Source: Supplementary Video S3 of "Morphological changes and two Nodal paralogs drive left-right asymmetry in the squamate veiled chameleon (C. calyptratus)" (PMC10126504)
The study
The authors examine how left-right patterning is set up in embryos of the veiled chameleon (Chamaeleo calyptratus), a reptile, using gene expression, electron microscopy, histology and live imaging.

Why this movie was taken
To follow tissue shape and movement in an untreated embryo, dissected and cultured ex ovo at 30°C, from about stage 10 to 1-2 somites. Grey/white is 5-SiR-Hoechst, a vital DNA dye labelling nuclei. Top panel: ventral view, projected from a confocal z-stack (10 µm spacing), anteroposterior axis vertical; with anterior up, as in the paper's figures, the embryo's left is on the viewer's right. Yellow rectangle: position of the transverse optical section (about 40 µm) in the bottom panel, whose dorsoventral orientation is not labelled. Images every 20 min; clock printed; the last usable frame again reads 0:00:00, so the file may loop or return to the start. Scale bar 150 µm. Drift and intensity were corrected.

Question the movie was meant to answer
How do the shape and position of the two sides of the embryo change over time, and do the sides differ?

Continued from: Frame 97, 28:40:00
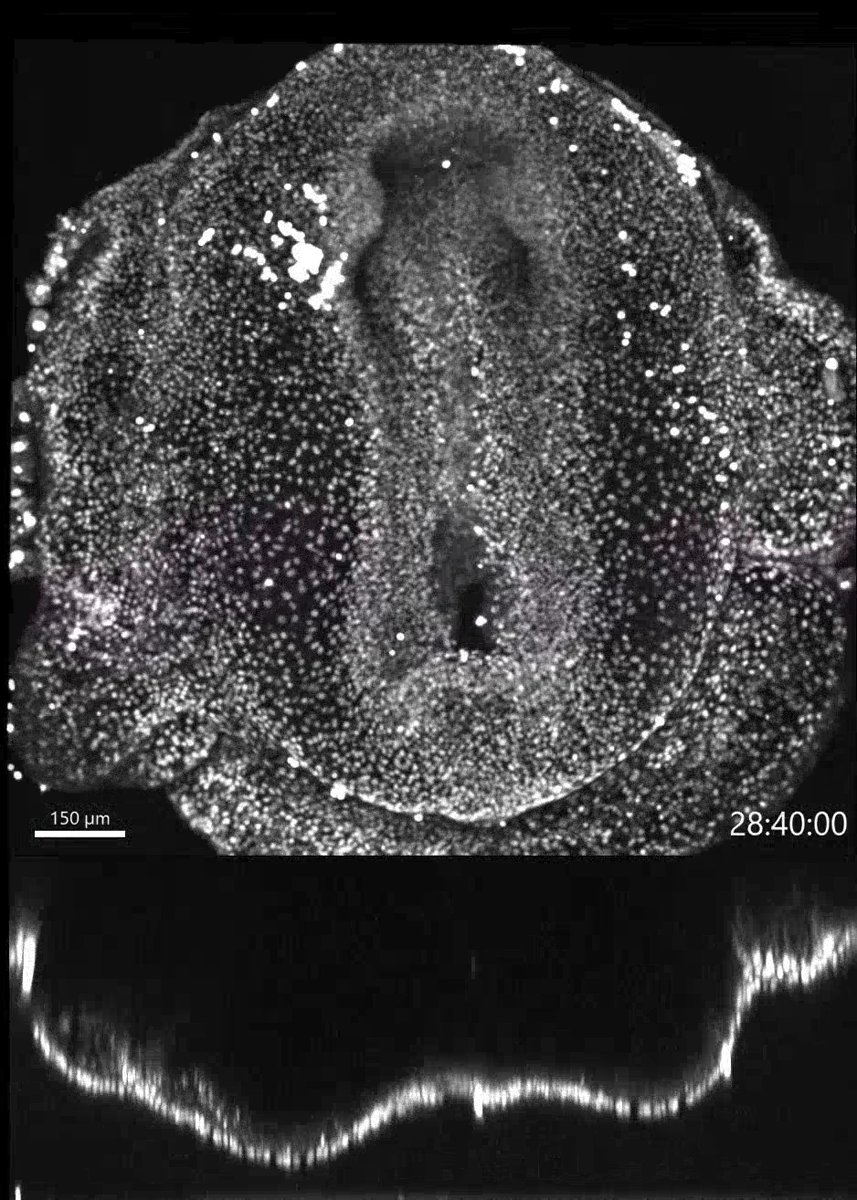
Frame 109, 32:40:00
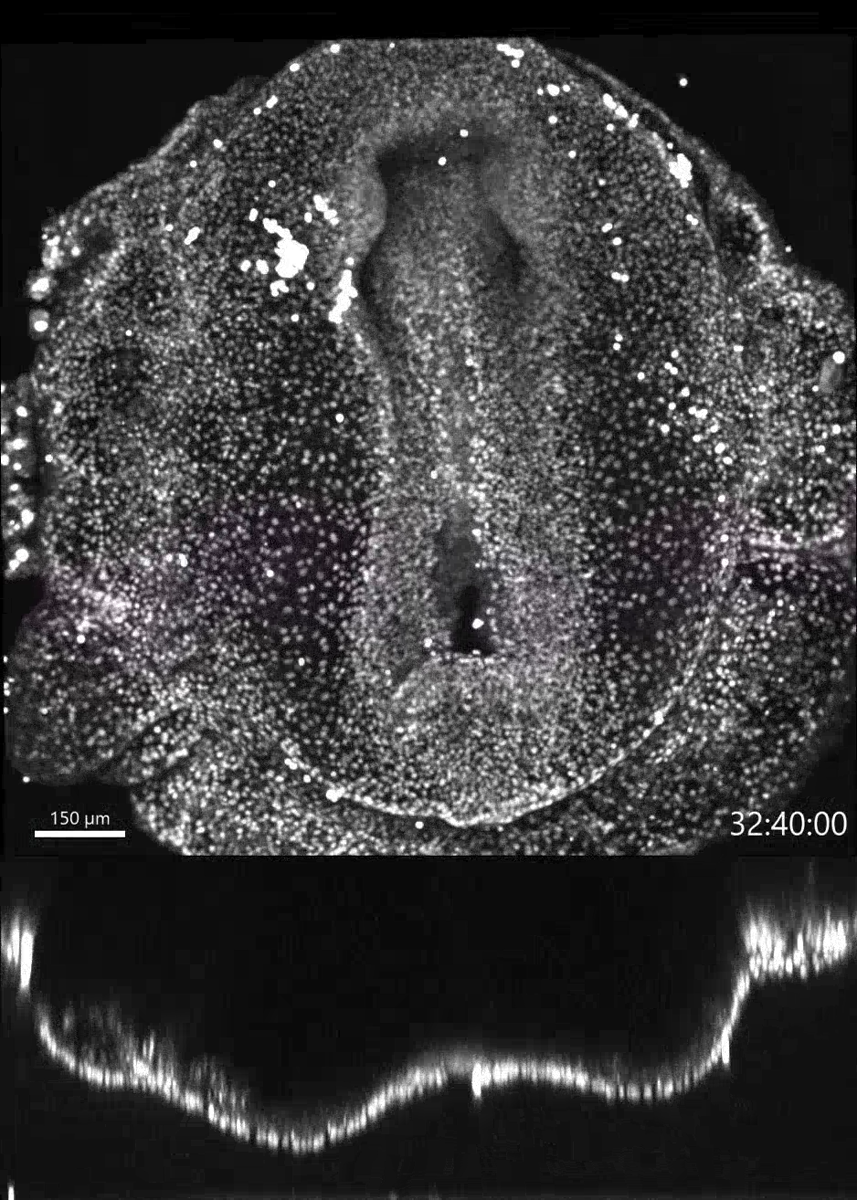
The embryo's axis is still narrowing, from both sides, behind the head. There the crowded axial tissue goes from about 405 to 355 µm across, its two borders each moving in by roughly 25 µm, while axial nuclei keep sliding headward at 3-4 µm per hour. Only the presumed right gains a crease, which from about 30:00 runs back from the head recess along the axial edge. The tissue is probably folding inward there as the head fold extends toward the trunk. Part of a clump of probably dying cells beside the recess separates and moves about 30 µm toward this edge, fitting local inward movement. A second, shorter crease outlines the presumed-right end of the posterior lip.

The presumed-left head recess sharpens, so the paired hollows match better. Pit position and floor relief hardly change, and no somite boundaries are clear.

Outside the embryo proper, bordering tissue on the presumed left thickens in section from about one row of nuclei to two or more by 30:40. This is too fast for proliferation alone; epithelial overlap or compaction at the nearby furrow is likelier. Bordering tissue behind the presumed right keeps spreading. The one-sided creases could be early sidedness, but the pre-existing tilt and uneven margins could also produce them.

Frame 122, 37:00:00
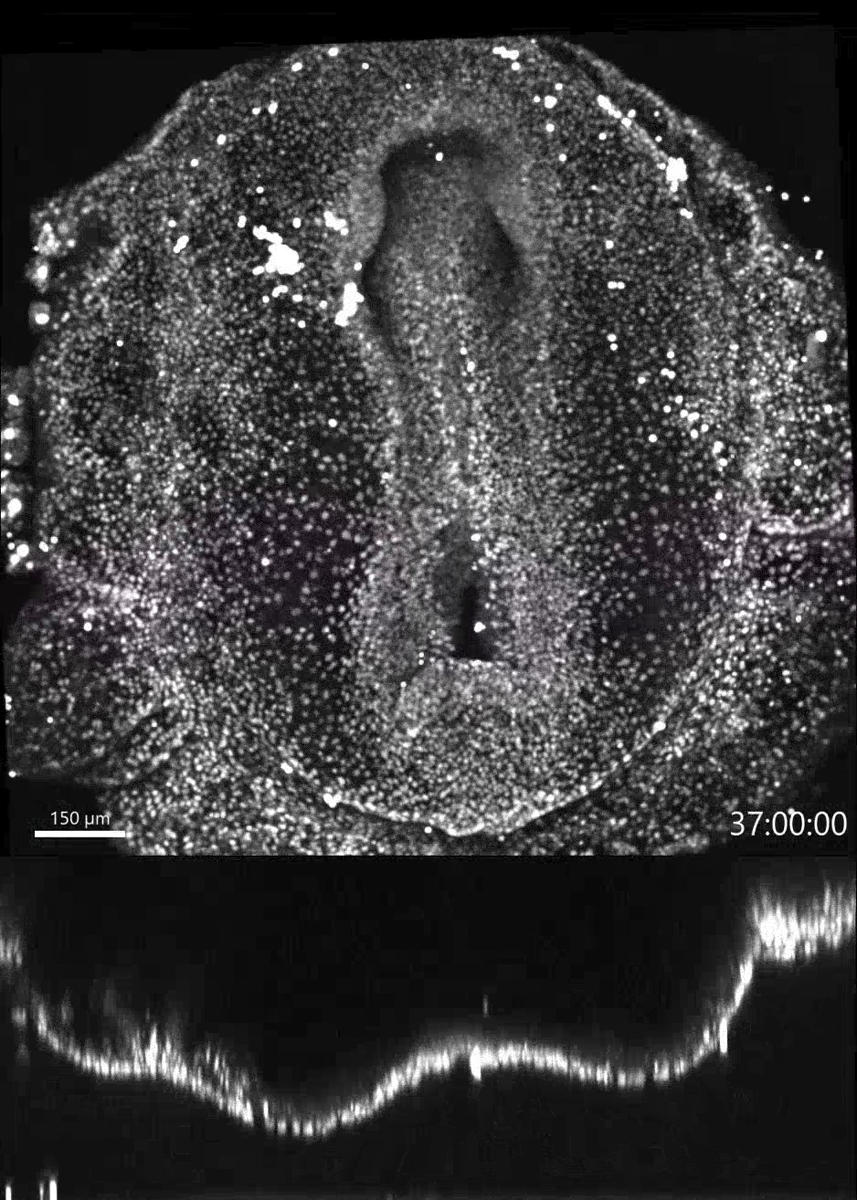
The embryo changes little here, mainly continuing to narrow behind the head. The crowded axial tissue there draws in by perhaps another 35 µm, with both borders contributing, the presumed left slightly more, while the crease along the presumed-right edge shortens. Flank nuclei now move inward at only 2-3 µm per hour on each side and axial nuclei headward at about 2, so convergence and extension are slowing together and at similar rates on the two sides. Floor relief barely changes in section and the presumed-right trough remains the deeper one.

The pit gradually becomes a narrower, straighter slot against the posterior lip, and its dim anterior remnant shrinks slightly, as expected if surrounding cells are closing around the probable canal mouth. The paired head hollows persist with little further deepening, and no somite boundaries are clear.

Outside the presumed-left border, nuclei progressively crowd into a band along the furrow, supporting compaction or overlap there. The small rotation of the whole embryo comes from drift correction and is not evidence of sidedness.

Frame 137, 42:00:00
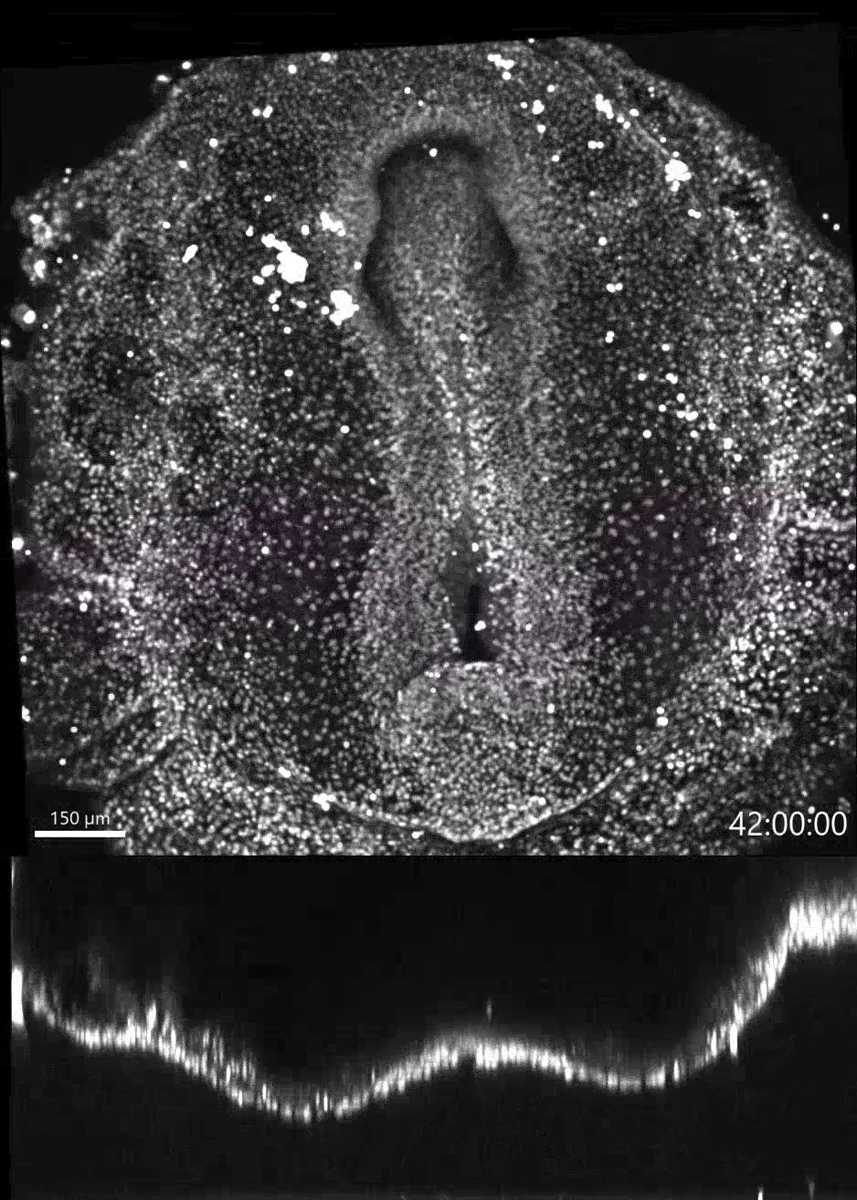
The embryo's axial tissue now mostly sharpens at the midline, while its narrowing behind the head nearly stops. From about 40:20 the nuclei there resolve into a thin seam, into which the broad head plate tapers like a funnel. Two rows of nuclei that flanked the midline strip have drawn together to form it, as expected if notochordal cells are packing together or endoderm is closing beneath them. The pit becomes a narrower slit. Behind it the posterior lip gains a rounded, nucleus-dense outline, edged by a crease on the presumed right and probably thickening posterior tissue that will feed later axis growth. The paired head hollows persist and no somite boundaries are clear.

In section, the presumed-right trough rises while the left stays level, so the depth difference falls by about a third. A relaxing tilt would do this, but so would a real change in floor shape, and one section cannot separate them. The presumed-left wall relaxes from a steep step into a gentler slope, its edge moving outward by roughly 50 µm as the furrow there fades. The nuclear crowding I described along that furrow therefore looks more like a temporary fold, now opening, than lasting compaction.

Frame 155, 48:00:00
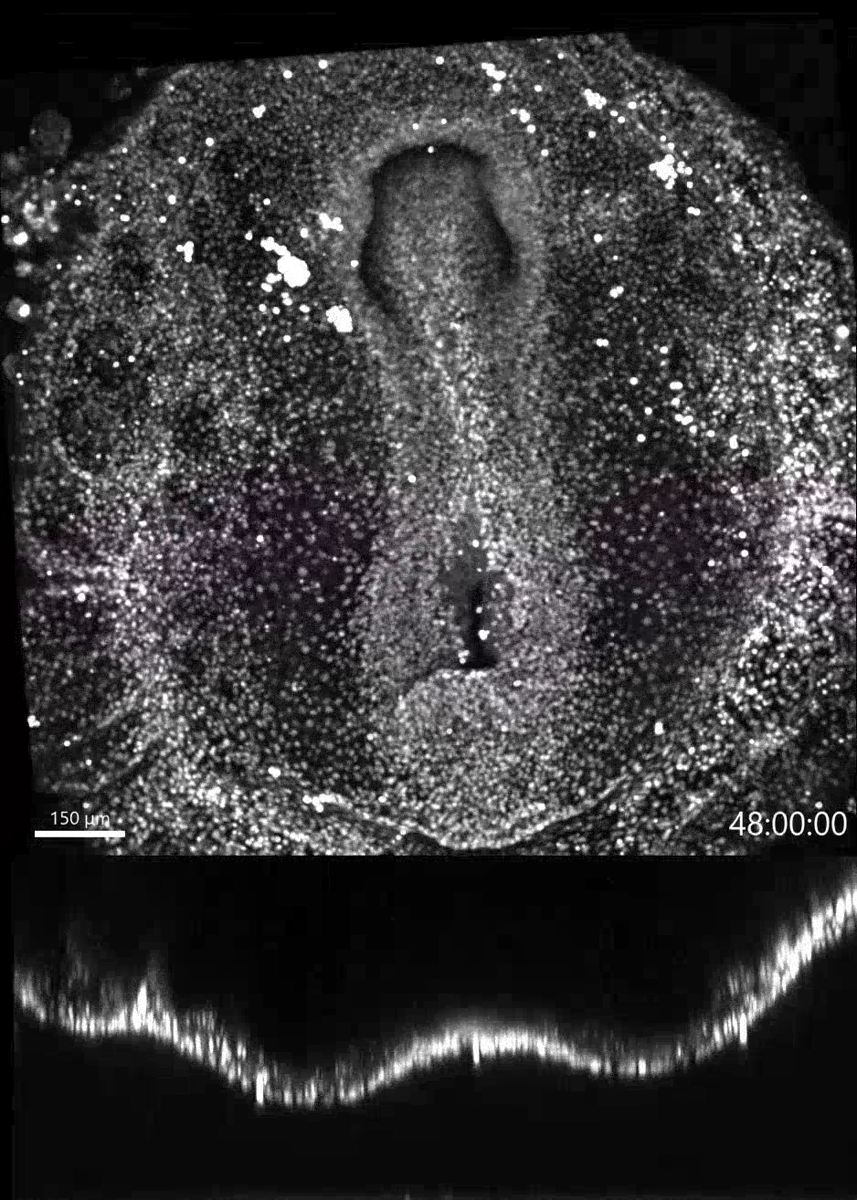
The embryo's axial width has settled, but its head fold is still advancing. Axial tissue keeps almost the same width behind the head and around the pit, so narrowing has effectively stopped. The distance from head to pit hardly changes because two movements offset each other: axial nuclei creep headward at about 2.5 µm per hour, while the front edge of the head recess moves back by roughly 15 µm. The axial tissue is therefore sliding under the fold, as expected while a foregut pocket forms. The head plate becomes slightly blunter in front. The pit remains a slit, now interrupted by bright bodies that are probably dying or shed cells. The posterior lip blends into its neighbours on the presumed left but keeps its crease on the presumed right. No somite boundaries are clear; any segmenting mesoderm may lie too deep to resolve.

Outside the axis, the presumed-left wall loses its upper shoulder and becomes an even slope, continuing the unfolding. Fainter nuclei above its base suggest an overlapping layer, as on the other side earlier. In section, ridge and troughs rise together with little change in relief, probably whole-sheet movement or residual drift. No progressive left-right difference in width or position appears in the axial tissue.

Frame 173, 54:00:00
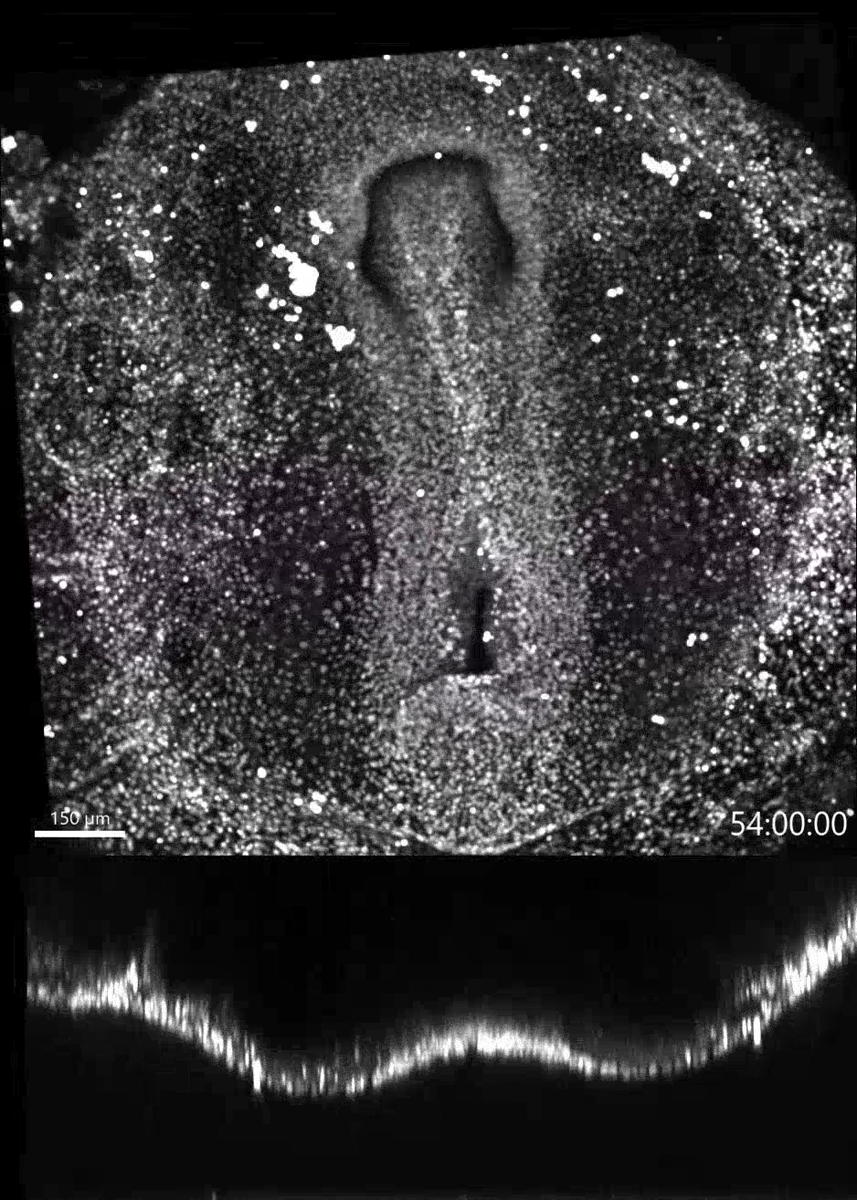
The embryo's axis keeps its width while tissue still slides through it. Axial nuclei creep headward at about 2 µm per hour, and the rim of the head recess moves a little farther back over them, so head folding continues slowly although the paired hollows look much the same. Nuclei in the midline seam form a continuous line from the head plate toward the pit, consistent with notochordal cells packing together or endoderm closing beneath them. The pit remains a slit, clearer now that fewer bright bodies block it, so it has not sealed, and the crease on the presumed-right side of its posterior lip persists.

Outside the axis, a second row of nuclei gradually lifts away from the base of the presumed-left wall, leaving a distinct gap in section, while the wall's outer end lowers. This strengthens the idea of an overlapping layer there; an epithelial fold or fluid separating two tissue layers could produce it. On the presumed right, the outer dip flattens into a shelf, probably further unfolding. The presumed-right trough rises again, halving the remaining depth difference, so the floor is becoming more symmetrical. No somite boundaries are clear, although the culture is nearing the expected first-somite stage.

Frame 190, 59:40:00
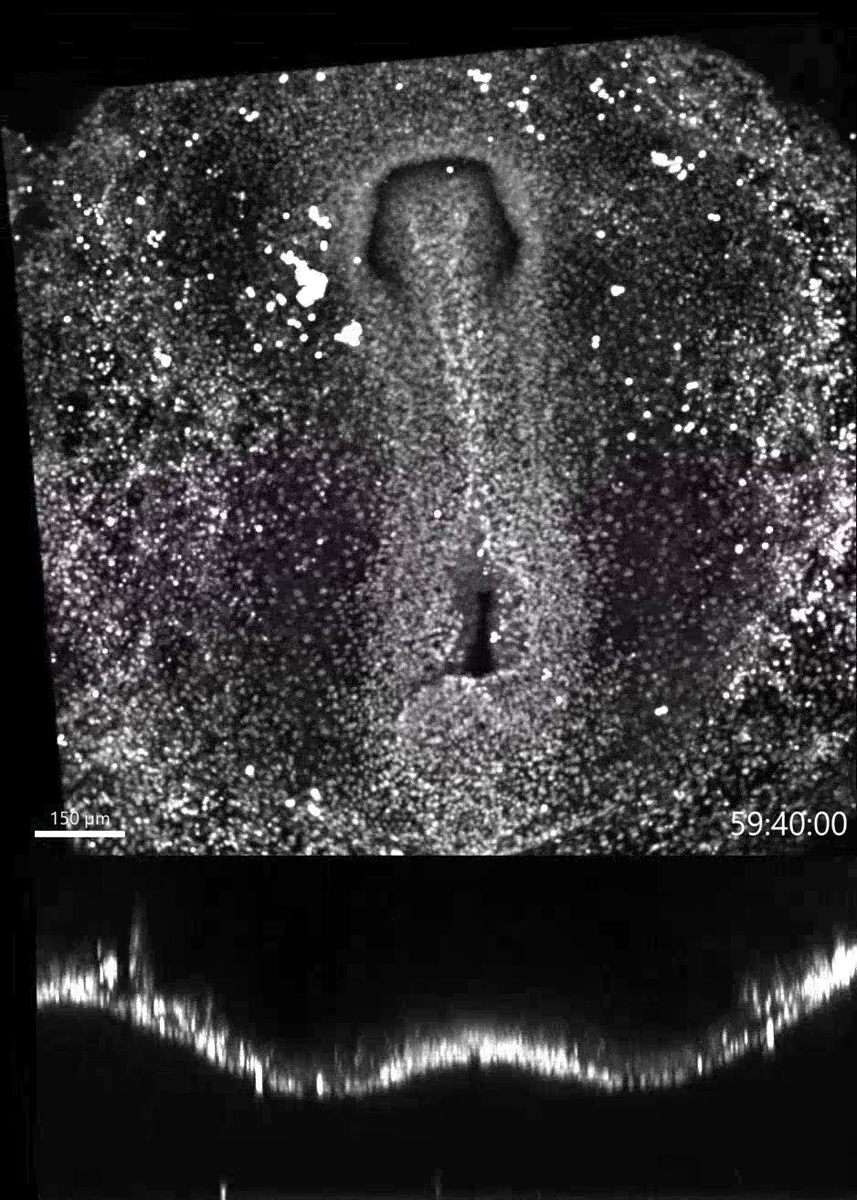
The embryo's axis is largely stable in width while its midline still refines. The seam of nuclei gradually becomes narrower and more continuous from the head plate almost to the pit, supporting notochordal packing or endodermal closure. Axial nuclei keep creeping headward at about 2-2.5 µm per hour, though the presumed-right border becomes less sharp. The recess around the head plate darkens, its outline becomes more angular and its rim moves slightly back, probably further head folding. The pit remains an open slit, with the one-sided crease beside its posterior lip.

The main movement is again at the edges. The presumed-left wall steadily lowers by roughly 60 µm at its outer end, as expected if the margin is relaxing or spreading. Its second row of nuclei persists without clearly lifting farther. Nearby and on the opposite flank, bordering nuclei form a more patchy network with dark gaps, perhaps through cell clustering or culture-related thinning.

The two troughs come almost level, ending the deeper floor on the presumed right, so floor shape no longer separates the sides. No somite boundaries are clear.

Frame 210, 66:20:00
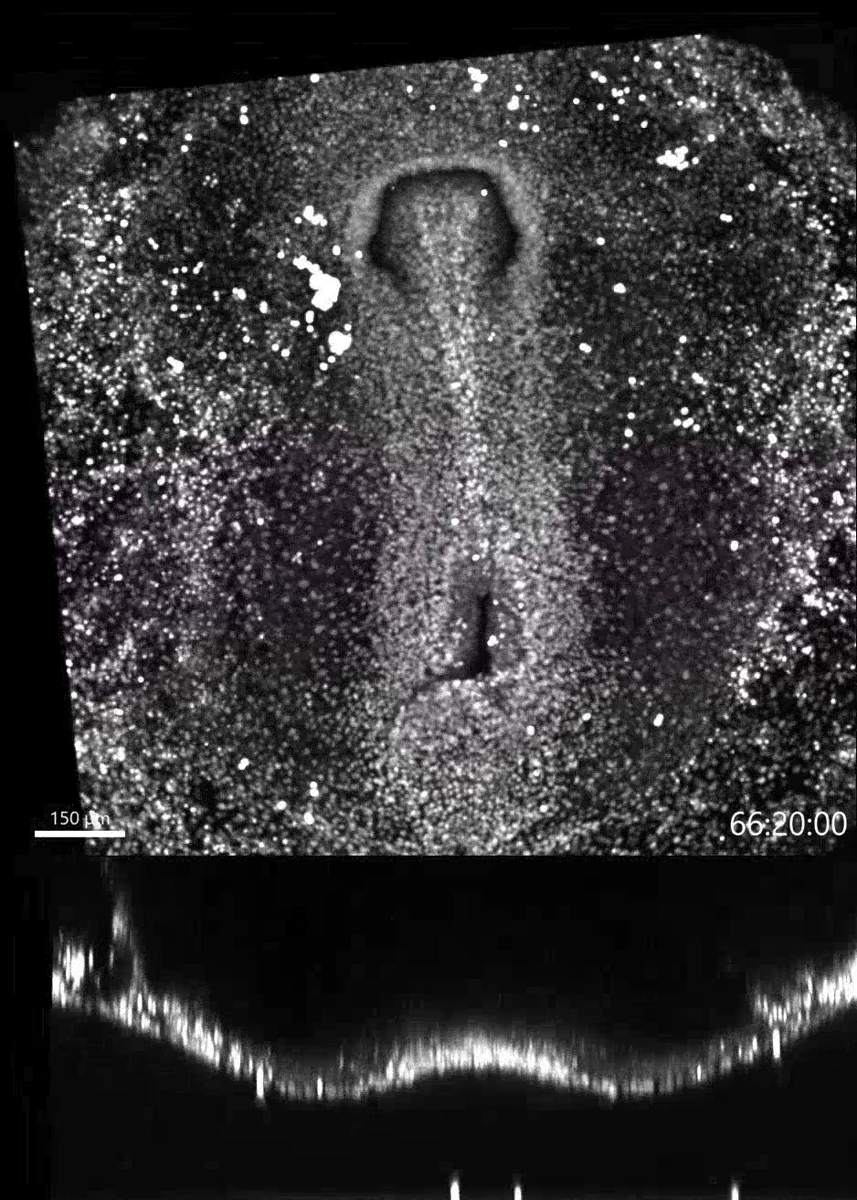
The embryo's probable canal mouth keeps closing while the rest of its axis holds its shape. The pit's open part gradually becomes a narrower slit, especially in front, as grey tissue fills its presumed-right side. Surrounding cells are probably drawing together, though a tilting canal wall could also hide the opening. Behind it, the curved crease along the presumed-right side of the posterior lip deepens and joins the foot of the slit, giving the opening a one-sided, hooked outline. This is the most persistent sidedness in the axis, though local folding or tilt could cause it. Axial width and the midline seam hardly change. The front of the head recess moves back by about 15 µm as axial nuclei continue headward beneath it, so the fold still deepens.

The margins keep remodelling. The presumed-left wall lowers by roughly another 20-35 µm at its outer end, and its second row of nuclei now stands apart more clearly. On the presumed right, an upright flap near the outer edge steadily grows taller in section, probably an epithelial fold or curling margin. Ridge and troughs remain matched. No somite boundaries are visible.

